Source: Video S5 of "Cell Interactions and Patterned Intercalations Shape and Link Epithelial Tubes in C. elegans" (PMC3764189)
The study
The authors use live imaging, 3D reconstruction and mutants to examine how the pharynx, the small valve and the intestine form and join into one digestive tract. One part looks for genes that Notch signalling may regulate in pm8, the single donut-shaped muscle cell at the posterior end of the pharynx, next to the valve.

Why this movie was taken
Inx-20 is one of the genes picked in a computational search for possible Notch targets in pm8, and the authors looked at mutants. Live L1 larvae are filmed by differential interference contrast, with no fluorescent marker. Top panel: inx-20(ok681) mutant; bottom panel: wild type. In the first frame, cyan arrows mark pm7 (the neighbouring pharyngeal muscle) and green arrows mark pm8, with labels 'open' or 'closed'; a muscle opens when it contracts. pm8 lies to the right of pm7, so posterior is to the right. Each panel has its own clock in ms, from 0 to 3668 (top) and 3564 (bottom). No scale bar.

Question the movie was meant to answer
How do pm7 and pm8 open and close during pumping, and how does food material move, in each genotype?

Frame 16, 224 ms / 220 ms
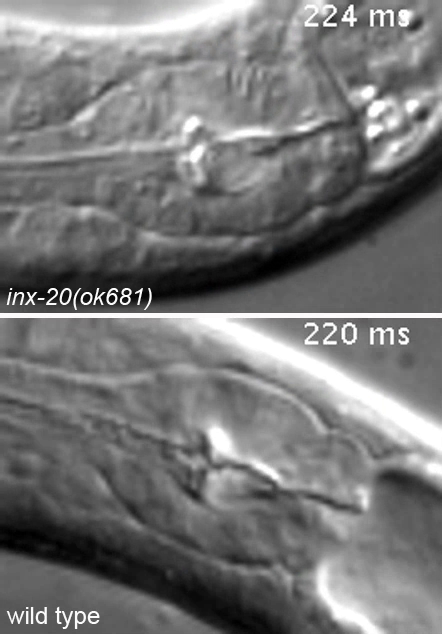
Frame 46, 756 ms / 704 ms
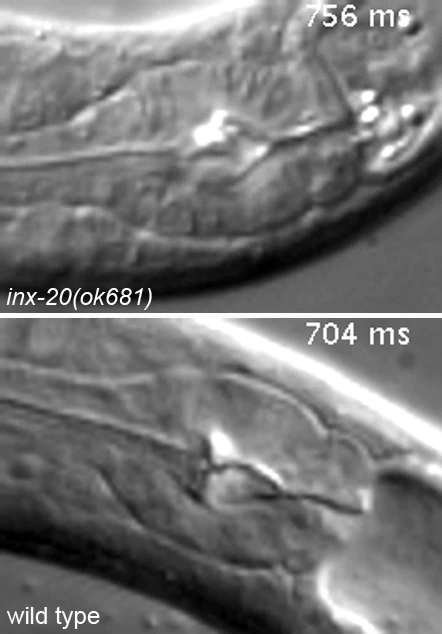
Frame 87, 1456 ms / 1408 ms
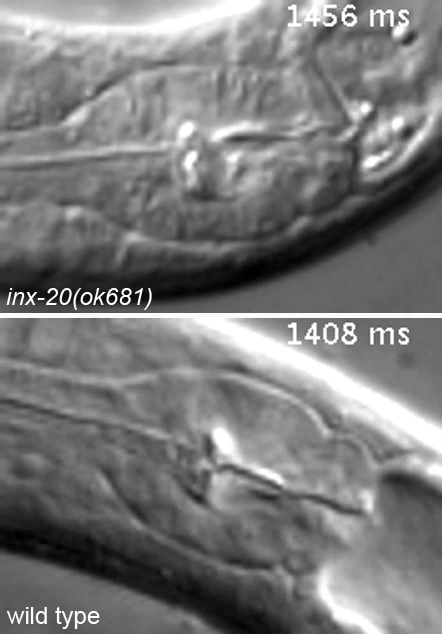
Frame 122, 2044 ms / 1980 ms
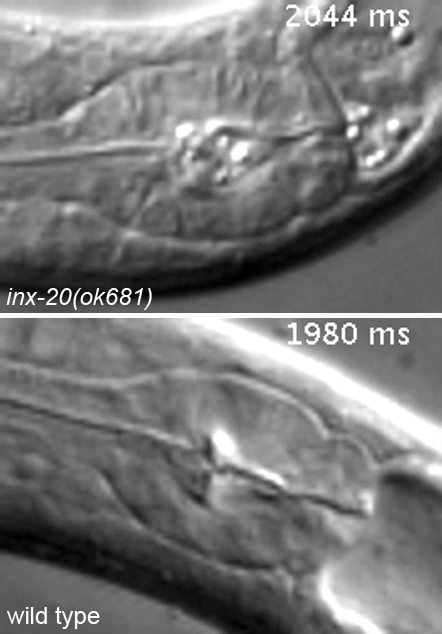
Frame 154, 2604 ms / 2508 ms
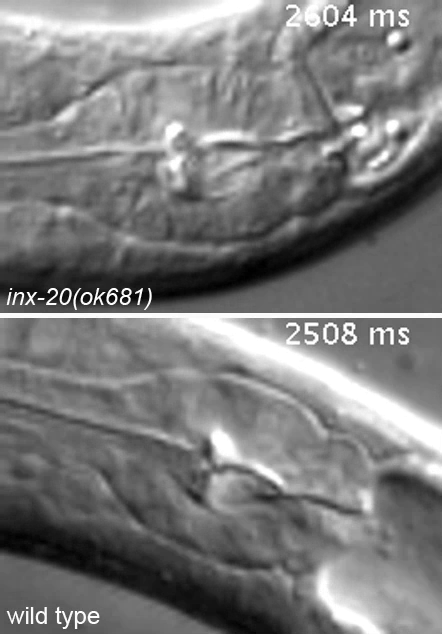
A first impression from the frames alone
Without INX-20, pm8 loses its brief opening at each plate return and contracts late and for several hundred ms at rest. Frames: wild-type pm8 opens for roughly 40-130 ms as the grinder plates return, in every one of 15 strokes. Mutant pm8 stays shut at the returns of 112, 784 and 1232 ms. It then opens at about 308-616, 1316-2016 and 2184-2576 ms, mostly while pm7 rests. Established: innexins form gap junctions and pharyngeal muscle is electrically coupled. Inference: pm8 can probably fire on its own, and coupling may normally both start and end its contraction. The lengthened opening is unexpected, because simple uncoupling predicts silence or random brief openings.

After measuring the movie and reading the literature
Mutant throat's exit muscle opens long, mistimed
In one worm larva lacking the gap-junction gene inx-20, the last ring of throat muscle misses its brief opening after 6 of 8 pumps and instead stays open three times for roughly 0.3 to 0.65 seconds; the loss of coordination is the authors' own published result, the durations are not, and the cause is untested.

pm8 is the ring muscle that lets food leave the pharynx. In the one wild-type larva shown, it opens once per stroke as the grinder plates come back: 15 openings in 15 strokes, mostly one or two 44-ms samples long. In the one inx-20 larva, pm8 is shut at 6 of 8 returns, though a partial change follows one of these by 56 ms. It makes three long openings, about 0.2-0.3, 0.6-0.65 and 0.4 s. Two markers agree: likeness to the closed image, and contrast of the bright closed-lip line, 105-118 in two closed periods against 8-67 in the openings. Neighbouring tissue did not change, and repeated frames were removed by the clock.

The first reader's outline is thus right with two corrections. The third opening begins on time at the plate return but does not end. The second stays open through a complete pm7 stroke. A fourth, partial event at 2800-3052 ms is ambiguous.

Two patterns I first believed did not survive. That openings end as the next pm7 stroke begins looked like 3 of 3 by hand but is 2 of 4 with automatic events, chance about 0.14. That the valve changes before pm8 vanishes when the lip line is used: both start together in openings 1 and 2, and the valve is often altered with pm8 shut (31% of samples).

The mechanism is untested. Lost coupling explains the missed openings well. Whether pm8 fires by itself for hundreds of milliseconds, or is pushed open by gut contents moving forward (a particle does move anteriorly at 1316-1400 ms), cannot be told from DIC in one larva. Calcium imaging of pm8 and more larvae would decide.

The source paper already makes the central claim: pm7 and pm8 are not coordinated in inx-20 larvae, pm8 can open before pm7, and food is regurgitated. Figure 9J shows pm8 open with pm7 closed, then staying open. Figure S4 shows only the reporter. I found no durations, miss counts or animal numbers in text, Methods or supplement passages read. Other innexin mutants, eat-5 and inx-6, are known for asynchronous pumping. My searches found no later pm8 analysis.

So this is a real event in one animal and mainly a quantification of a published phenotype. Only the prolonged duration is unprinted.

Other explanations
1. pm8's own prolonged contraction (about 55%). For: open lips normally mean contraction; pharyngeal muscle has plateau potentials; opening 3 starts on time and does not end. Against: no activity measured; opening 1 is gradual, over about 150 ms or more.
2. Passive opening by reflux (about 30%). For: openings 1 and 2 coincide with valve changes; a bright particle is in the valve at x=333 at 1316 ms and moves anteriorly to x=302 by 1400 ms; particles sit in pm8 in opening 2. Against: pm8's lip line begins to change at the same time as the valve, opening 3 has no valve lead, and the valve is often changed with pm8 shut.
3. The next pm7 stroke ends the opening (about 20%). Against: automatic test 2 of 4, chance 0.14-0.15; one stroke left pm8 open.
4. Drift, focus or repeated frames (under 5%). Against: stable control tissue, two agreeing markers, wild-type control.
5. Condition of this larva (about 15%): particle-packed gut, 8 strokes against 15 in similar time.

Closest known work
PMC3764189 (opened, source; nearest): same claim of uncoordinated pm8 and regurgitation, same movie. Left as new: only the durations, the miss count and that one opening starts on time but does not end.
PMC3920094 (opened, passages): review; eat-5 and inx-6 mutants, and inx-3 larvae, pump asynchronously; inx-20 expression listed, no phenotype. Same kind of defect, other genes and muscles.
PMC4267947 (opened, passages): eat-5 loss uncouples terminal bulb, which contracts less often; same principle, not pm8.
PMC13252183 (opened, passages): inx-20 at anterior pharynx, pharyngeal-intestinal and intestinal-rectal junctions; ok681 extends reproductive span; no pm8 or pumping measurement in passages found.
PMC12002347 (opened, passages): plateau potentials and their termination; background.

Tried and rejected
Whole-image phase correlation gave jumpy registration, replaced by template tracking. Every opening late: rejected, opening 3 is on time. Only at rest: rejected for opening 2. Ends locked to pm7 onset: seemed 3/3, failed with automatic events. Valve leads pm8: seemed true in 2 of 3 by one score, vanished with the lip-line marker. Gap-brightness measure: uninformative. Focus or repeated frames: rejected.

